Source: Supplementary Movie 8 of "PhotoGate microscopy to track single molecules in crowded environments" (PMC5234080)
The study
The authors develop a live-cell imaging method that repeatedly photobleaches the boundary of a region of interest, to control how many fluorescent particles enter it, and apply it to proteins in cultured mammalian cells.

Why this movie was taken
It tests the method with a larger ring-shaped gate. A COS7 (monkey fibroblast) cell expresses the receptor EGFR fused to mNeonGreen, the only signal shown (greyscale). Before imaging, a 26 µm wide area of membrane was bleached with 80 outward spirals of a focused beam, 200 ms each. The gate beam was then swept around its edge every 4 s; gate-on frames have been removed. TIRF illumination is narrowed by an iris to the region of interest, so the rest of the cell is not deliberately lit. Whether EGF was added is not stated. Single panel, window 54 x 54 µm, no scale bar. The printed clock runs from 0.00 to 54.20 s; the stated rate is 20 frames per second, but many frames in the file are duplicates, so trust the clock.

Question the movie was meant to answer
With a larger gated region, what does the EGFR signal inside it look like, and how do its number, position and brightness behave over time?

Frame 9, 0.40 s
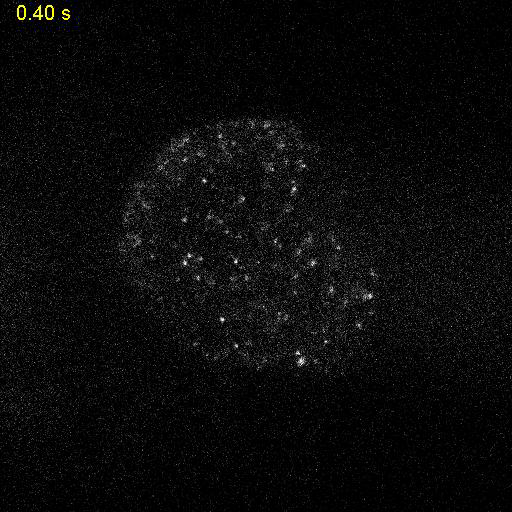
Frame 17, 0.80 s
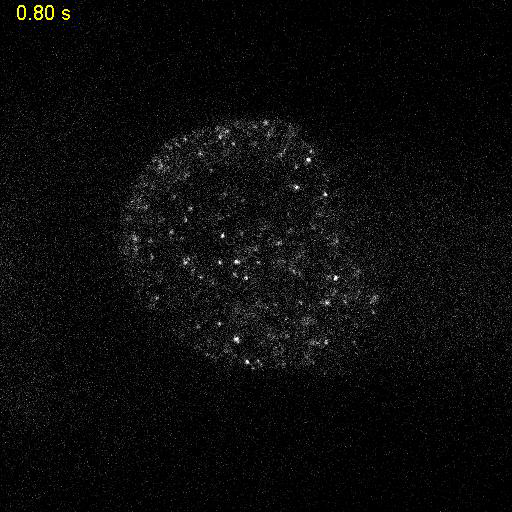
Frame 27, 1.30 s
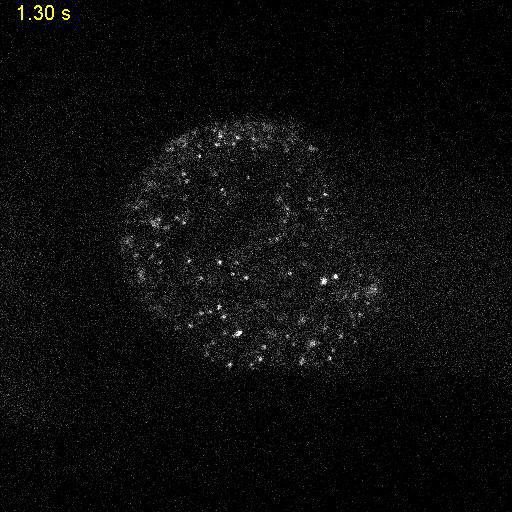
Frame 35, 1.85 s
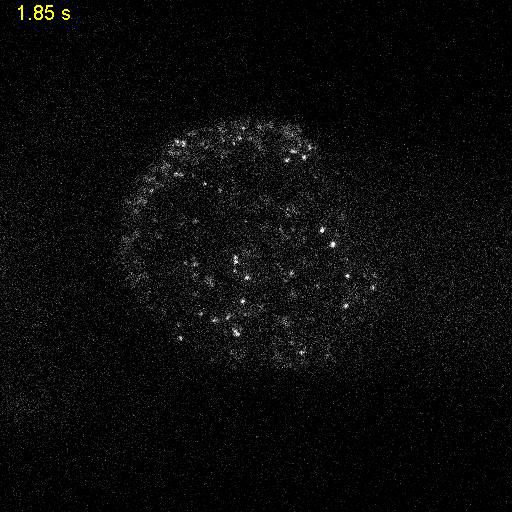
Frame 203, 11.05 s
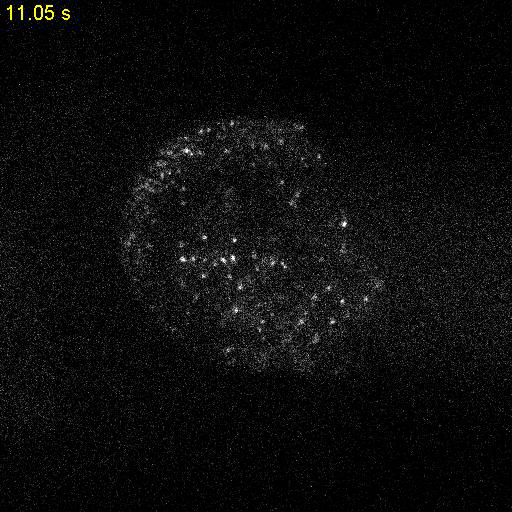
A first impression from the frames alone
A hazy body is followed at the same place by a sharp bright EGFR spot with a halo, then is gone: candidate endosome docking or fusion. Seen: a blurred patch at 6.10 s lies within roughly half a micron of a compact bright spot surrounded by diffuse glow at 7.65 s. No comparable object is evident there at 9.20 s. The notes do not describe this event. Known: an endosome approaching the basal membrane brightens and sharpens in TIRF, and fusion spreads cargo laterally. Inference: recycling EGFR may be delivered here, which would bypass the gate by supplying bright receptors from the cytoplasm. The sampled frames are about 1.5 s apart, so continuity is unproven.

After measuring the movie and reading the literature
Hazy receptor body brightens, narrows; fusion not seen
In the one event measured, a blurred cluster of EGFR light (roughly three to six single spots' worth) stayed at one place for about four seconds, brightened, then faded to an ordinary sharp dot that dropped out, with no visible spreading of receptors into the surrounding membrane.

What cannot be settled comes first. The movie has no endosome marker, depth channel or pH-sensitive tag, so what the hazy body is, and why it fades, are inferences from one event in one cell.

EGFR receptors in this membrane appear as sharp dots, but some light is hazy. The first reader saw a haze at 6.10 s, a spot with halo at 7.65 s and nothing at 9.20 s, and proposed an endosome docking or fusing.

The observation holds. Signal stays within about half a micron of one place from about frame 75 to 159. In the hazy phases it is about 0.4-0.6 um wide (Gaussian sigma), against 0.15 um for dots in the same frames, so the field was in focus. It brightens to roughly five or six dots' worth near 7.5 s, then loses over two thirds of its light while narrowing to a dot like one or two receptors, which drops at about 8.6 s.

The order is not a simple approach and merger. A dot already sat there at the start, and the site alternates between sharp and hazy. Across 90 haze peaks in this movie, sharp dots came before in 69 and after in 60. Hazy bodies also occur in the one other comparable movie (1 of 1).

Full fusion should spread receptors outward. Injected synthetic fusions put a surrounding ring six to seven grey levels above its surroundings; the real ring was below them. That is about three standard deviations, on a background that was itself changing. The final drop also looks like loss, but only at about two standard deviations. Release of one or two receptors would escape both tests.

An out-of-focus body is my first choice, at about 50%. Before the peak, 8 of 13 frames were smoother than nearly all simulated groups of three to five receptors, even moving at EGFR's measured speed. But in the brightest phase 0 of 11 were: that phase fits four or five in-focus receptors equally well, and much faster molecules could also look smooth. Receptors collecting in a trap therefore remain a strong rival, about 35%. The brightest phase straddles a missing 0.15 s, probably a gate sweep; my attempt to test gate timing failed.

The source passages and the figures opened do not describe the event. The nearest paper opened shows unliganded EGFR recycling through endosomes in the same cell line; another shows EGFR gathering in coated pits. Nothing here needs new biology. An endosome marker with an external pH-sensitive tag would decide.

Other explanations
1. Several EGFR molecules collecting by chance or in a membrane trap or coated pit (about 35%). For: a spot was there from frame 1; the site is third brightest of 101 local maxima in the time mean; the peak phase looks like 4-5 in-focus receptors; the paper reports 2.3 s pauses in 7% of spots without EGF. Against: the earlier haze is too smooth for 3-5 receptors at normal mobility. 
2. Full fusion with lateral spread (about 5%). For: brightening then decay. Against: narrowing, outer ring falls. Release of one or two receptors cannot be detected. 
3. Gate or optical artefact, such as revived dark molecules or stray light (about 10%). For: the maximum follows a clock gap; no gate-phase test succeeded. Against: amplitude had risen by frames 129-133, before the gap; neighbour width is steady, which excludes focus drift. 
4. Noise: rejected; fitted amplitude is about 7-15 times its error in most event frames.

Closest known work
Nearest: PMC4716840 (opened by passages): unliganded EGFR continuously recycles through Rab11 endosomes in COS-7. Same receptor and cell line, so vesicles near the membrane are expected; it measures bulk recycling (167-273 s). Left as new: only one single-event trace without a marker.
PMC4648588 (opened by passages): EGFR alternates free, confined and immobile and aggregates in clathrin-coated pits without requiring ligand. Supports the trap rival.
PMC5525284 (opened by passages): TIRF model of transferrin receptor vesicle fusion with pH-sensitive tag and outward diffusion, the signature missing here.
PMC4217495 (opened by passages): persistent and consecutive kiss-and-run exocytosis of receptors in neurons; repeated events at one site, different receptor, cell and probe.
PMC10170156 (abstract only): unliganded EGFR confined in tetraspanin nanodomains.

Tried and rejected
Final drop (frame 159 to 161): aperture signal fell by 3230, against -196 +/- 1617 at control sites (3% as low) and -228 +/- 1615 for injected spreading; it points to loss rather than spread, but only at about 2 SD. Two-component fits: broad part peaks at frame 137 and narrows, but reaches the fit's lower bound of 3.2 px, so late widths are not used. Direction test: of 90 haze peaks in Movie 8, a sharp fit followed in 60 and preceded in 69, so no forward bias; the criterion is loose in a crowded field. Haze track linking was too permissive (31 detections per window) and is not used. Automatic clock reading failed, so haze against gate phase was not tested.

